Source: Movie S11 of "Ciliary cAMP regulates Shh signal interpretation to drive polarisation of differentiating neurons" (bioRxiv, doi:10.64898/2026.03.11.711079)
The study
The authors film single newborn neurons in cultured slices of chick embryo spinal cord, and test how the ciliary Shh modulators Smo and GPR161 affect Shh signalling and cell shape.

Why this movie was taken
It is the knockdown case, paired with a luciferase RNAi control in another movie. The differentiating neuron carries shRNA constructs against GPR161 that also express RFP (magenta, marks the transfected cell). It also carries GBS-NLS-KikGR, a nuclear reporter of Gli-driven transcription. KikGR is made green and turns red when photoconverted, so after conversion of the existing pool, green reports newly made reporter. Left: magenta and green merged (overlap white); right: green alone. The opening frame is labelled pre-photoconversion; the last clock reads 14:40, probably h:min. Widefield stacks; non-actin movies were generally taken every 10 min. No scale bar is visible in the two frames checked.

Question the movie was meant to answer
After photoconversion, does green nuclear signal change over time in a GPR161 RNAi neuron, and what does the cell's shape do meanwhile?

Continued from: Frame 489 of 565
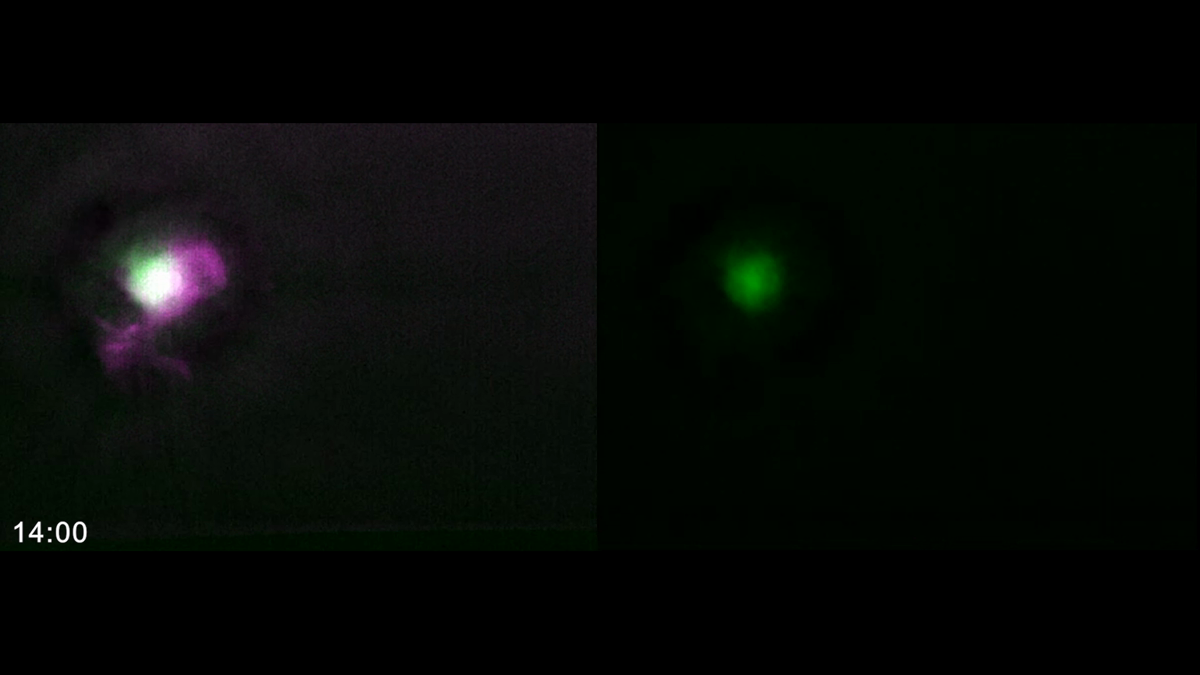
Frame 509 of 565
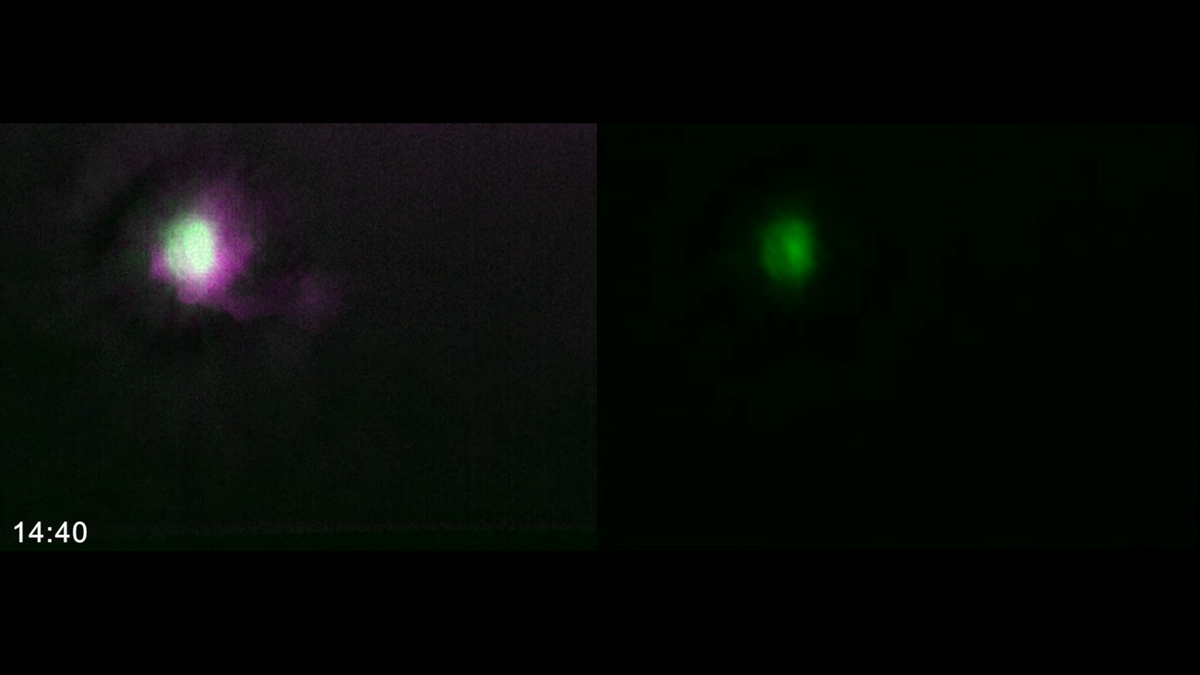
The neuron has redirected its outgrowth once more: by 14:10 most of the splayed process had collapsed, leaving one short branch with a bright knot at its tip. By 14:20 a process on that side had a narrow stem and a forked, filament-bearing end like a growth cone. It curved by 14:30 and is now a diffuse taper. Actin-driven protrusion probably reused the surviving branch, while actomyosin withdrew its neighbours, although focus may explain some of the final fading.

The nucleus moved by about one full diameter, mainly in two steps, and is now oval. In the last step the process shifted similarly, so slice drift could contribute as much as nuclear migration.

Unconverted KikGR now shows sharp, patchy contrast, and the summed signal is slightly higher than at 14:00. Across the whole recording the summed signal climbs from background to a bright nucleus without a sustained fall, which supports Gli-driven transcription continuing after conversion. In the paired luciferase RNAi neuron, by contrast, no lasting nuclear signal returned by 11:50 and a long axon persisted. That comparison favours GPR161 loss as the cause of both the renewed reporter and the unstable arbor, but it is one cell against one.

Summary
GPR161 normally supports ciliary cAMP/PKA signalling, which favours Gli repressors; depleting it should ease Gli-driven transcription. In chick newborn neurons Gli activity is normally lost at apical abscission, and GPR161 then enters the remodelled cilium (PMC7252506). Here Gli-binding sites drive nuclear KikGR, and photoconversion separates old reporter from new. The neuron began with a wedge-shaped soma, a long forked probable axon and a nucleus full of unconverted KikGR. Conversion removed that signal by 0:00. A trace returned over the soma at about 1:00 and was a compact spot by 1:40, probably after transcription, translation and maturation. The signal was clear by 4:20. Peak nuclear brightness then stalled from about 7:10 to 9:30 as the nucleus blurred, but the signal summed over nucleus and haze kept rising to 14:40. By then the peak was about 70% of its displayed pre-conversion level, and the sum was above it.

The visible axon thinned and was largely lost by 0:50. Processes then grew, branched and withdrew, often within 10–20 minutes, without one lasting axon. The soma alternated between compact and spread forms while the nucleus moved within it. Actin protrusion and actomyosin contraction probably drove this, though focus repeatedly hid or revealed processes.

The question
Yes: unconverted KikGR returned after conversion and kept accumulating. It was at or near background at 0:00–0:50, faint at 2:20 (frame 139), clear at 4:20 and 8:10 (frames 199 and 315), and highest in summed signal at 14:40 (frame 509). This supports continuing Gli-driven transcription, but accumulation alone does not show rising Gli activity. Defocus, as at 12:10 (frame 435), lowers peak brightness without lowering the sum. Meanwhile the neuron lost its visible axon and stayed unstable, ending as a compact soma with a diffuse process.

Other movies of the study give the comparison. A luciferase RNAi neuron showed no lasting nuclear return by 11:50 and a DMSO neuron none by 5:00; both kept a long process. A neuron given the Smo agonist SAG regained nuclear reporter by 3:50. This favours GPR161 loss as the cause, but these are single cells with different starting brightness, and knockdown is not measured here.

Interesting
1. The axon was lost within an hour of conversion. Violet light alone is an unlikely cause, because the converted luciferase cell kept its axon, and two GPR161 RNAi neurons in movies without photoconversion also made unstable processes. Altered cilium–PKA signalling may have weakened the cytoskeleton. I am fairly sure the visible axon changed, and moderately confident that knockdown contributed. RNAi-resistant GPR161 rescue, with more cells, would test this.

2. The apparent mid-movie plateau in reporter brightness was mostly a focus effect. Summed signal rose throughout and was, if anything, steeper after 11:00. Gli transcription may have strengthened, or haze and display scaling may have distorted the late rate; confidence in continuous accumulation is good, in the change of rate low. Confocal nuclear volumes with a stable nuclear reference, a short-lived or MS2 Gli reporter, and a second conversion would test this.

3. The nucleus repeatedly moved within the soma, and cytoplasm and outgrowth often switched sides. The centrosome and cilium may reposition with them, or contraction may push cytoplasm across. In another GPR161 RNAi neuron carrying an actin probe, bright actin marked changing process tips and spots in the cell body, which supports actin-driven outgrowth. Nuclear movement relative to the soma is moderately secure, except late in the movie where drift may contribute; the mechanism is a guess. Imaging centrosome, cilium, actin and microtubules together, with acute myosin or dynein inhibition and fixed tissue landmarks, would test it.

